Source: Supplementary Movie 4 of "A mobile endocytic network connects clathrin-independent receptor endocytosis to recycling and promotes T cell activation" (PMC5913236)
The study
The authors follow the T cell receptor (TCR) in Jurkat T cells, a human T cell line, using photoactivation, and test what the membrane-organizing proteins flotillin-1 and flotillin-2 do in its traffic.

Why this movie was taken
It is the flotillin knockout counterpart of similar films of unmodified cells. The Jurkat cell lacks both flotillins (CRISPR/Cas9) and expresses the TCR subunit TCRζ fused to PA-mCherry, which becomes fluorescent only after 405 nm light. It sits on glass coated with activating antibodies (anti-CD3ε and anti-CD28). A restricted region of the outer membrane is briefly lit at 405 nm, then the cell is imaged for 250 s by live confocal microscopy at 37 °C. White signal is taken to be PA-mCherry. Single panel, 30 frames; the methods imply roughly 8 to 10 s per frame, with the first post-activation frame given as frame 3 (17 s). No clock, scale bar or mark of the lit region is visible in the frames supplied.

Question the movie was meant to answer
In an activated T cell without flotillins, does TCRζ labelled at the plasma membrane change its location over time, and if so when, where and how much?

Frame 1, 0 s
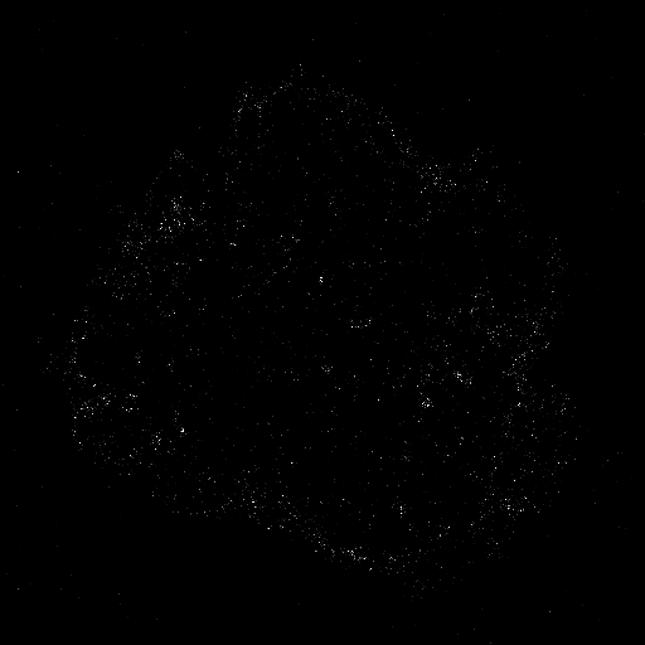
This Jurkat T cell is pressed against antibodies that crosslink CD3ε and CD28, so its receptors are engaged as they would be at an immune synapse. TCRζ is a signalling subunit of the TCR-CD3 complex; its cytoplasmic ITAM motifs are phosphorylated by Lck and then recruit ZAP-70. In T cells generally, the surface TCR pool is not static: receptors diffuse, cluster, are endocytosed and partly return through recycling endosomes. Flotillins, which assemble on the inner face of plasma and endosomal membranes, are absent here. The experiment will light up only a patch of surface TCRζ, so that signal later found elsewhere can be traced to receptors that left that patch, by lateral diffusion or by endocytosis into vesicles.

For now almost all the TCRζ-PA-mCherry is dark, as expected before the 405 nm pulse, since the first post-activation frame comes at about 17 s. Only when brightened does the cell appear, as sparse speckle with a broad, lobed margin that suggests it has spread on the glass. The speckle is denser along parts of the edge, which fits membrane, but it is probably a mix of slight pre-activated reporter, autofluorescence and detector noise. Isolated specks inside the cell cannot be called endosomes; this frame is the baseline.

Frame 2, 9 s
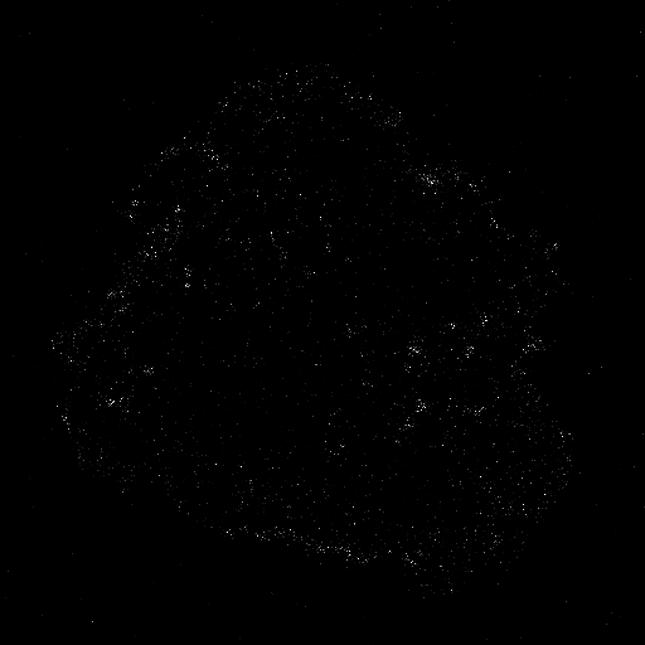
TCRζ-PA-mCherry is still almost entirely dark, so the 405 nm pulse has not visibly taken effect and no receptor movement can be read yet. What this second baseline frame adds is repeatability. The faint signal again fills the cell's footprint, stays far sparser outside it and is again denser along much of the margin. That makes detector noise alone a poor explanation and favours a little pre-activated reporter in the surface membrane plus autofluorescence.

The margin keeps its broad lobes but differs locally: one lateral lobe reaches slightly further out and the shoulder beside the top lobe looks fuller. In T cells spreading on anti-CD3, actin-driven lamellipodia extend and ruffle within seconds, so this is probably edge motion, though so few photons define the outline poorly. Small clumps recur in the same side of the interior, but not clearly in the same places; they could be dim vesicles or membrane folds, and later internal signal must be judged against them.

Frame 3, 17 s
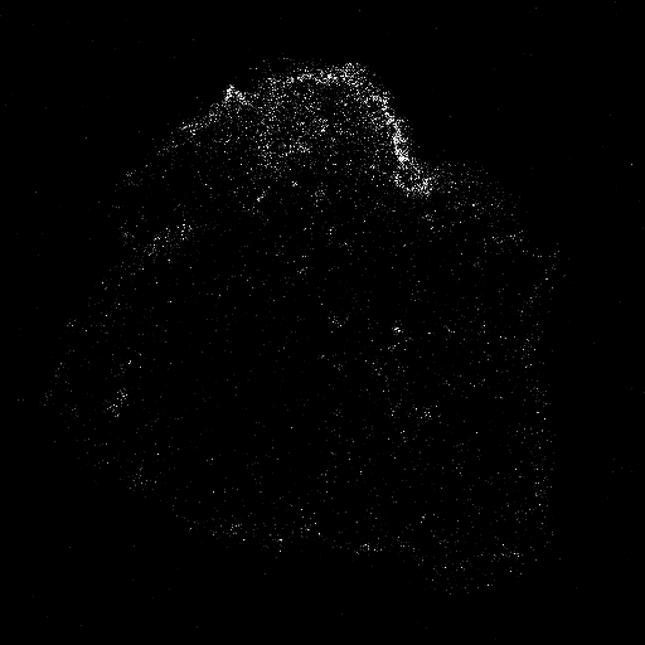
A patch of TCRζ has now become traceable. The 405 nm pulse has switched PA-mCherry on in the top lobe, while the rest of the cell stays near its earlier dim level. Because this conversion is essentially irreversible, the appearance of signal marks receptors where they were lit, not arrivals by traffic. TCRζ is densest along the lobe's rim, especially its flank down to the notch with the neighbouring shoulder, as expected for plasma membrane seen edge-on or folded.

The fainter haze inside the lobe is probably membrane seen face-on above or below the focal plane, though light passing through the cell could also convert TCRζ already in vesicles. It fades toward the cell body, through beam spread or a few seconds of diffusion. A few interior clumps resemble those seen earlier, so they are no evidence of endocytosis. This frame is the starting distribution. The opposite lateral edges also changed outline, consistent with continued ruffling.

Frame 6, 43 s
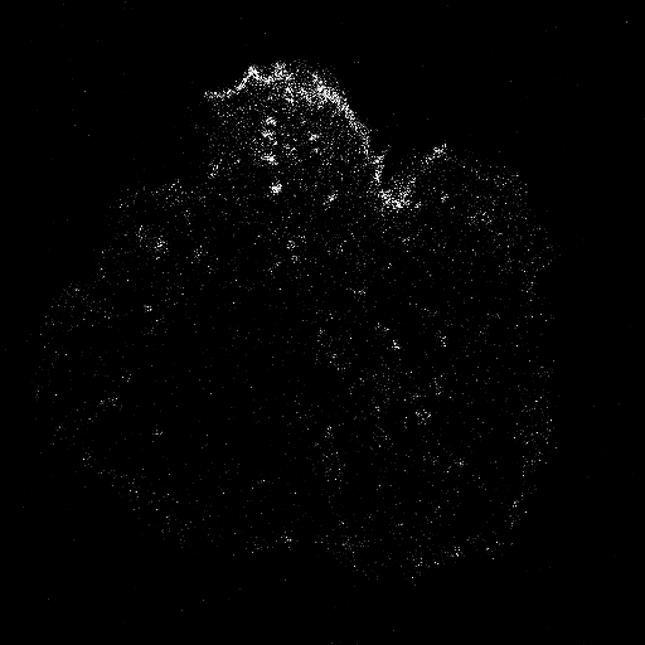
Some TCRζ in the lit lobe has gathered into compact spots, probably vesicles formed by endocytosis. At 17 s the lobe held mostly diffuse haze. One distinct spot appeared within about 9 s, then a looser cluster, and now several bright puncta lie in the lobe, set in from its rim. The one nearest the cell body has kept nearly the same place for about 9 s, which argues against noise. In T cells, engaged TCR is internalised by clathrin-dependent and clathrin-independent routes. If these are endosomes, early uptake does not require flotillins. Surface clusters, membrane folds or vesicles converted directly by the pulse remain possible.

Labelled TCRζ is still densest along the rim, although much of it forms the haze across the lobe, probably membrane seen face-on. Signal over the lobe and its shoulders has risen by nearly a fifth since 17 s, so this pool is not yet being emptied. TCRζ now also lines the neighbouring shoulder beyond the notch, consistent with lateral diffusion, although the notch itself is deforming. A thin ruffle swept over the lobe tip, and the lobe has narrowed as its other flank drew in. The cell centre still has almost no bright puncta, but its faint signal has risen by roughly half since 17 s, so slight early spread or delivery is possible.

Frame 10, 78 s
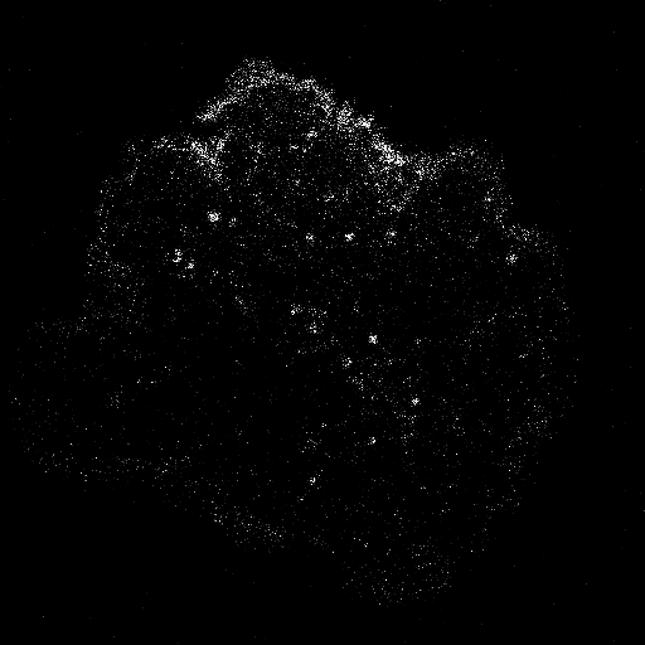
Labelled TCRζ now appears in compact puncta beyond the lit lobe, in the adjoining cell body, so some receptors have probably been endocytosed and carried inward. Two bright puncta stood there by about 60 s. One, below the notch, has stayed almost in place since; the other, beneath the opposite shoulder, shifted slightly outward by 69 s and now has two or three close spots at its place. Another punctum nearer the lobe's base appeared by 69 s and has hardly moved. Meanwhile the lobe's bright puncta dwindled, with one elongated spot left at 69 s and only weak ones now. That fits vesicles leaving, but fusion with the membrane or a focus change could also remove them, and 9 s gaps prevent linking individuals. Several spots deeper in the cell are also sharper than baseline, though their origin in the patch is unproven.

Most labelled TCRζ is still outside bright puncta and concentrated in the lobe region, densest along its rim, much of it probably still at the surface. It thins over the lobe and now lines both neighbouring shoulders, as lateral diffusion would predict. Lamellipodial remodelling also redistributes membrane: a cleft opened on the lobe's other flank by 60 s, then became shallower, as did the original notch. Early inward traffic therefore seems possible without flotillins.

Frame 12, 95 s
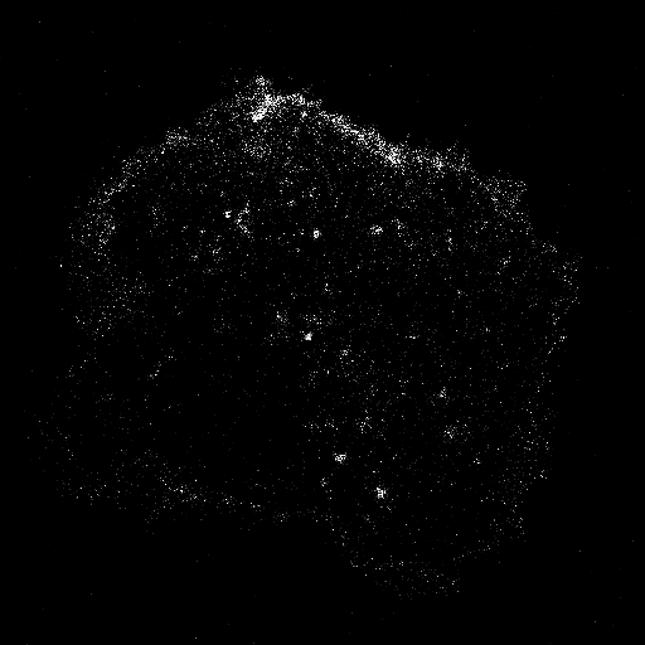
Membrane remodelling now moves labelled TCRζ more visibly than vesicle delivery does. The lit lobe drew back while the shoulder across its cleft advanced, so the cleft was nearly gone by 86 s, and the front is now almost continuous. TCRζ lines this smoother edge and shows more clearly along that shoulder, through lateral diffusion, membrane flow or both. The bright streak just inside the lobe tip is probably membrane folded where the cleft closed, rather than a new receptor cluster.

Puncta persist in a band beneath the lobe. Those below the advancing shoulder held position to 86 s; by 95 s the outer one has faded and a loose group lies close to the inner one. Two brighter spots have appeared deep in the far half, probably vesicles arriving or entering focus. Bright puncta are no more numerous than at 78 s, and the cell centre gained little over this interval. Yet its signal is about twice that at 17 s, so labelled TCRζ has been building up there, in vesicles or in membrane above and below the focal plane, without flotillins. Puncta largely avoid one dark interior region, perhaps the nucleus.

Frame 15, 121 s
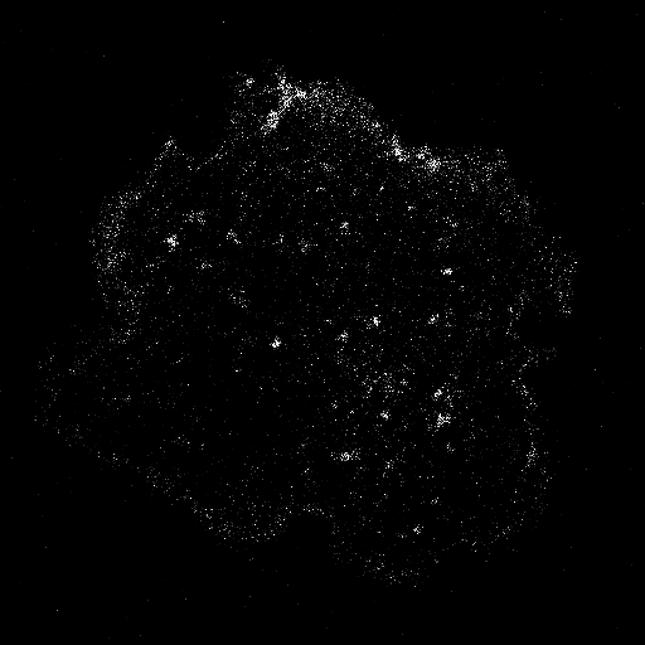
TCRζ is now leaving the lit end for the rest of the cell, and TCRζ-bearing puncta sit deeper, consistent with inward endosomal traffic despite the missing flotillins. From 95 to 121 s, signal over the lobe and its shoulders falls by about a quarter while signal over the cell centre rises by about half, with whole-cell signal nearly constant. That favours redistribution over bleaching, though lateral diffusion contributes and focus shifts could too. Two bright spots stood beneath the lit lobe at 103 s and one cluster at 112 s, but only weak spots remain there now, while several sharp ones lie in the centre and the half away from the lobe. One deep punctum in that half kept nearly the same place throughout, briefly looking elongated or double at 112 s, so it is probably a lasting, perhaps tubulating, endosome. Few bright spots enter the possible nuclear region.

The densest TCRζ is still at the surface. The streak inside the lobe tip lengthened inward and then shortened, becoming forked, which favours folded membrane over a receptor cluster. As the lobe bulged again, its rim became a broader, fainter band, with denser signal at the re-formed notch. Indentations on both lateral sides show that remodelling continues.

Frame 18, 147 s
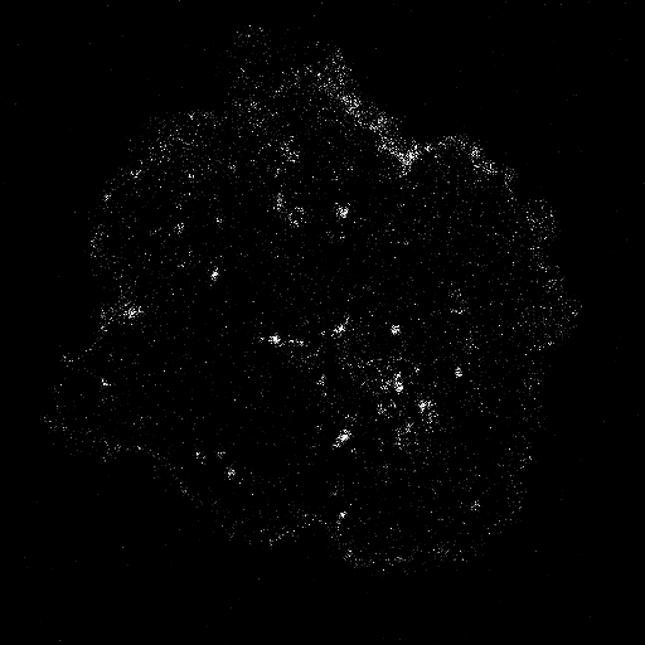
TCRζ now occupies a more persistent set of puncta in the centre and the half away from the lit lobe, and signal over the centre has risen by a further two fifths since 121 s. Several deep puncta stay within a small area throughout. The one that has lasted since 95 s shifts a little toward the centre by 138 s and back by 147 s, when it looks elongated. A second, beside the possible nuclear region, holds its place from 121 s and gains a short row of spots at 147 s, either a tubule or neighbouring vesicles. Around the centre, spots and haze form an arc at 138 s, then clumps. This may be a sorting or recycling compartment, though nothing marks its identity or proves that every receptor there came from the patch. Another punctum persists nearer the lobe, so transit is not synchronous.

The forked streak broke up: by 129 s a compact spot stood apart from the rim, then faded, so a collapsing fold fits, though membrane pinching inward is possible. Surface TCRζ remains densest along the lobe flank and notch. A lamellipodial sheet filled the opposite cleft by 138 s, and the lobe tip pushed outward, thinning its signal.

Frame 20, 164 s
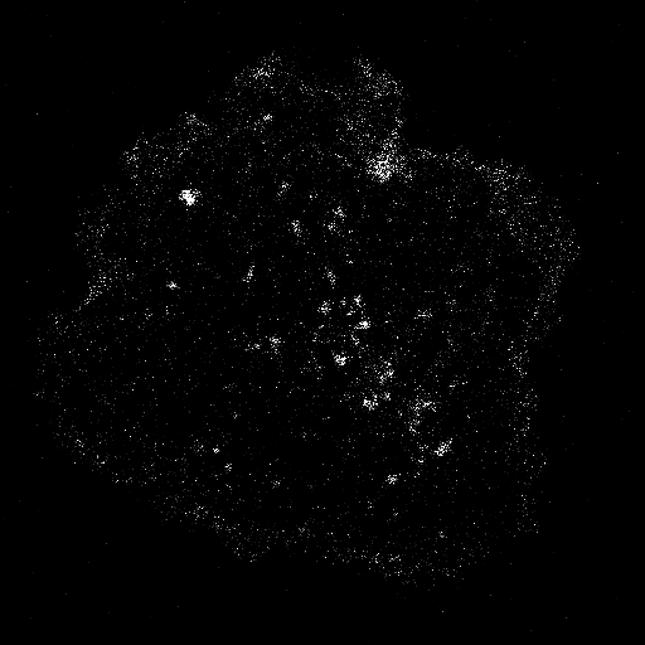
TCRζ-bearing compartments now reorganise around the cell centre, whose total signal changes little in this interval. The deep puncta are less bunched in the far half and form a broken chain from beneath the lit lobe through the centre. Inward endosomal traffic along microtubules toward the centrosomal region would fit, but so would outward recycling, since single spots cannot be linked across 9 s. The deep punctum that had lasted since 95 s is bright at 155 s and gone by 164 s, through movement, fusion or loss of focus. The one beside the possible nuclear region kept its place while dimming; the row beside it did not persist, so it was either a brief tubule or passing vesicles.

A very bright punctum appeared by 155 s under the shoulder across the cleft and stayed nearly still to 164 s. Only a much dimmer punctum lay deeper under that shoulder at 147 s. It could be an endosome moving into focus, vesicles clustering or a membrane fold; its sudden appearance makes local endocytosis alone less likely.

At the surface, the dense band along the lobe flank spread into haze, then concentrated at the notch's base as the flank bulged outward. This suggests membrane turning face-on and refolding rather than receptor delivery. Indentations on the far margin also shallowed.

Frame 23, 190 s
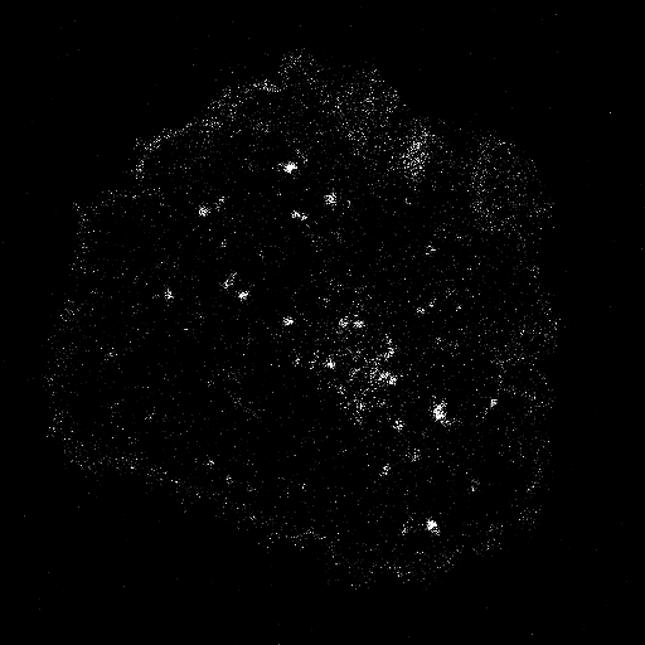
TCRζ-bearing vesicles now occupy two main zones, beneath the lit lobe and around the centre, where signal rises by about a quarter from 164 s, so the shift toward central compartments continues without flotillins. The punctum beside the possible nuclear region, or a successor close by, is bright again from 172 s and edges slightly toward the lobe. Beyond the centre, toward the lateral edge, another bright punctum is present from 172 s and stays within a small area, brightest at 190 s. Haze thickens around the central puncta by 190 s, as tubules and small unresolved vesicles of a recycling compartment might, though out-of-focus signal could look similar. Puncta under the lobe also brighten, so peripheral vesicles are not simply emptying inward; continued uptake, fusion or outward recycling could supply them.

The very bright punctum under the shoulder shrinks, with a companion beside it at 172 s and again at 190 s, and shifts slightly inward. That favours a vesicle cluster loosening over a membrane fold. One bright spot near the far margin appears only at 190 s, so its arrival is unproven.

Surface TCRζ at the notch spreads along the lobe flank by 181 s, then forms a weaker patch further outward as the notch fills. Membrane reshaping and lateral diffusion both fit.

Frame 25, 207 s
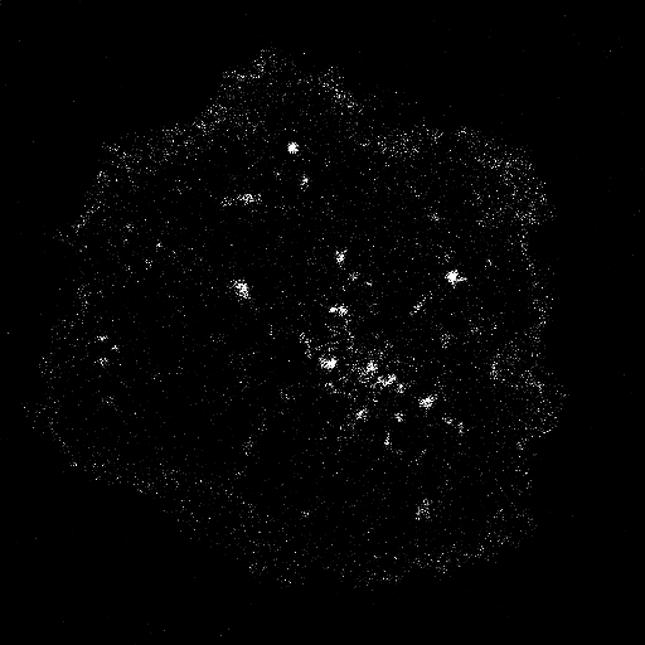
TCRζ now gathers into more distinct compartments at the cell centre, so intracellular accumulation continues without flotillins. The central haze was still broad at 198 s with a branched bright core, and by 207 s it is a chain of compact puncta with less haze. Vesicles clustering or fusing in a recycling compartment would fit, as would tubules breaking up, though a focus change could sharpen them too. The bright punctum beyond the centre, present since 172 s, remains, slightly nearer this chain.

Traffic is not all inward. A bright spot beneath the lobe shifts steadily toward its tip, possibly outward recycling. Another between the centre and the lateral edge is elongated at 198 s, then brighter and further out with a streak behind it, but their identity is uncertain. The far-margin spot moves by 198 s and is gone or much weaker by 207 s.

The lobe's notch-side flank draws in and its dense surface patch disperses into a faint band. Unlike at 121 s, the densest TCRζ is now in puncta rather than at the surface.

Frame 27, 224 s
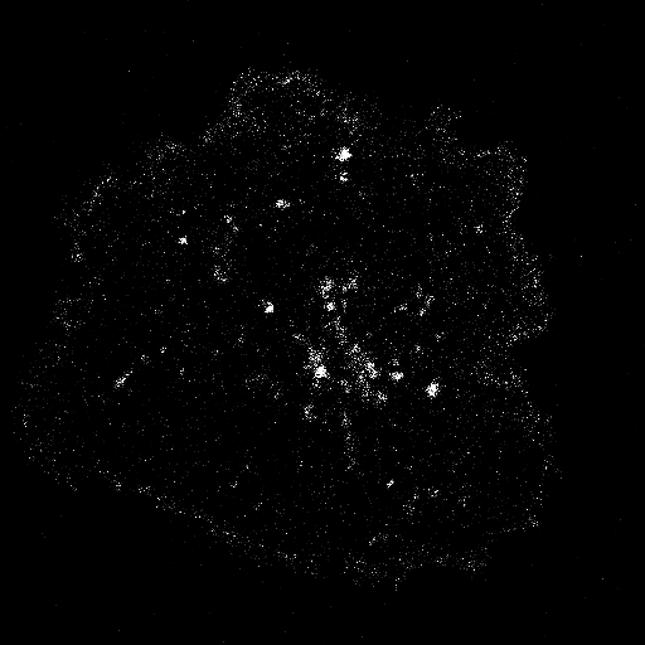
TCRζ stays concentrated in the central compartment, but its organisation is fluid. The compact chain seen at 207 s merges into short branched bands by 216 s, then into two hazy, spot-bearing clusters joined toward the lobe by a faint strand. A tubulovesicular recycling compartment exchanging membrane would fit better than simple progressive fusion, though focus drift could blur it. The bright punctum at the far end of the chain stays nearly in place.

Around it, traffic runs both ways. A punctum on the side away from that one gains a faint tail at 216 s, and by 224 s one probably identical to it lies nearer the centre, as microtubule-based inward transport predicts. The outlying punctum with a streak vanishes by 216 s while the streak briefly remains; fusion with the membrane or exit from focus are both possible. The lobe's bright spot, if the same vesicle, turns inward and sideways, so the earlier outward run was not sustained.

Surface TCRζ thins at the retracting lobe tip, and a brief dense patch on its flank disperses.

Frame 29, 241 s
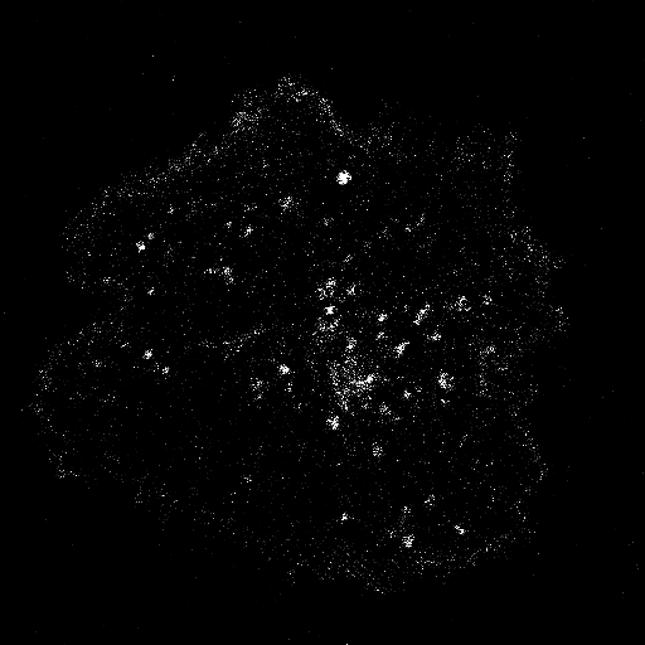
TCRζ-bearing puncta multiply around the centre while the central pool itself persists, so intracellular receptors keep moving between vesicles without flotillins. The two central clusters merge into branched haze by 233 s. By 241 s the haze has lost much of its branching, and distinct puncta lie between it and the lateral edge, where only a few spots stood at 224 s and signal is now about a quarter higher. The centre is no dimmer than at 224 s, so this is not a net loss from it. Vesicles budding from a recycling compartment would fit, as would other endosomes arriving or entering focus. The small group nearer the lobe hardly moves. The punctum at the chain's far end is nearly lost at 233 s, with a bright spot nearby again at 241 s, so focus changes matter.

Beneath the lobe, the bright vesicle moves inward, stretches at 233 s and rounds up where its smaller companion had been. The remaining spot is hardly brighter than the large vesicle alone was at 224 s, so fusion is possible but not shown; the companion may have moved, been overlapped or left focus. Puncta near the far margin persist from 233 s, so TCRζ vesicles also reach the periphery there.

Surface TCRζ briefly lines both lobe flanks as the lobe narrows, and a deep lateral cleft opens.

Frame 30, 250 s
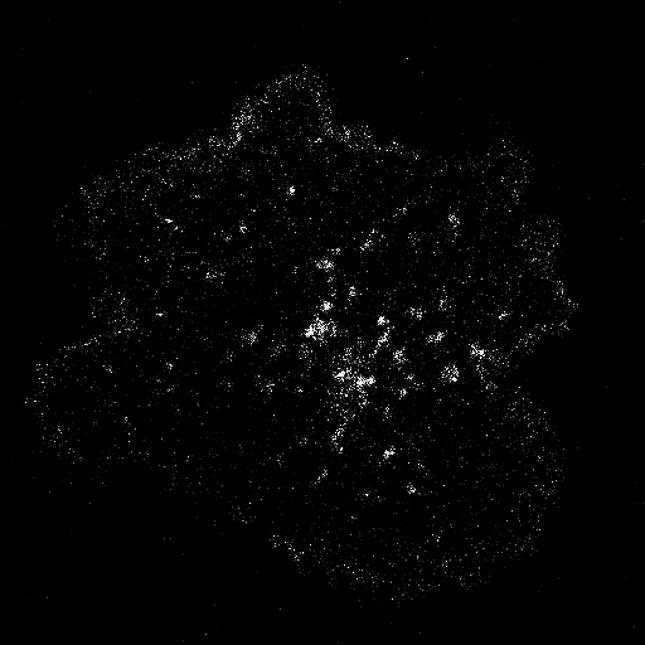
TCRζ stays in the central compartment in this last interval but changes arrangement there: the centre holds nearly the same share of the cell's signal as at 241 s, so nothing shows a net return from the surrounding puncta. The haze regains bright cores, and short strands join it to a punctum on its lateral side and extend toward the far margin, where the chain-end punctum loses its compact form. The group nearer the lobe becomes denser. A tubulovesicular recycling compartment exchanging membrane would fit. Several puncta toward the lateral edge hold roughly in place, while those near the far margin vanish, through movement, fusion or loss of focus.

The large bright vesicle beneath the lobe is gone; a smaller spot off to its side cannot be confidently linked to it. The lobe rounds outward, TCRζ stays faint along its rim, and a new lateral cleft opens.

Over 250 s, then, labelled TCRζ shifted from the lit end into the rest of the cell, with central vesicles as the brightest destination, so endocytosis and inward transport probably proceed without flotillins. Other work likewise finds TCRζ endocytosis unaffected but sorting from Rab5 to Rab11a endosomes and recycling reduced in flotillin-knockout Jurkat cells [PMC6763463]; this movie cannot report those steps.

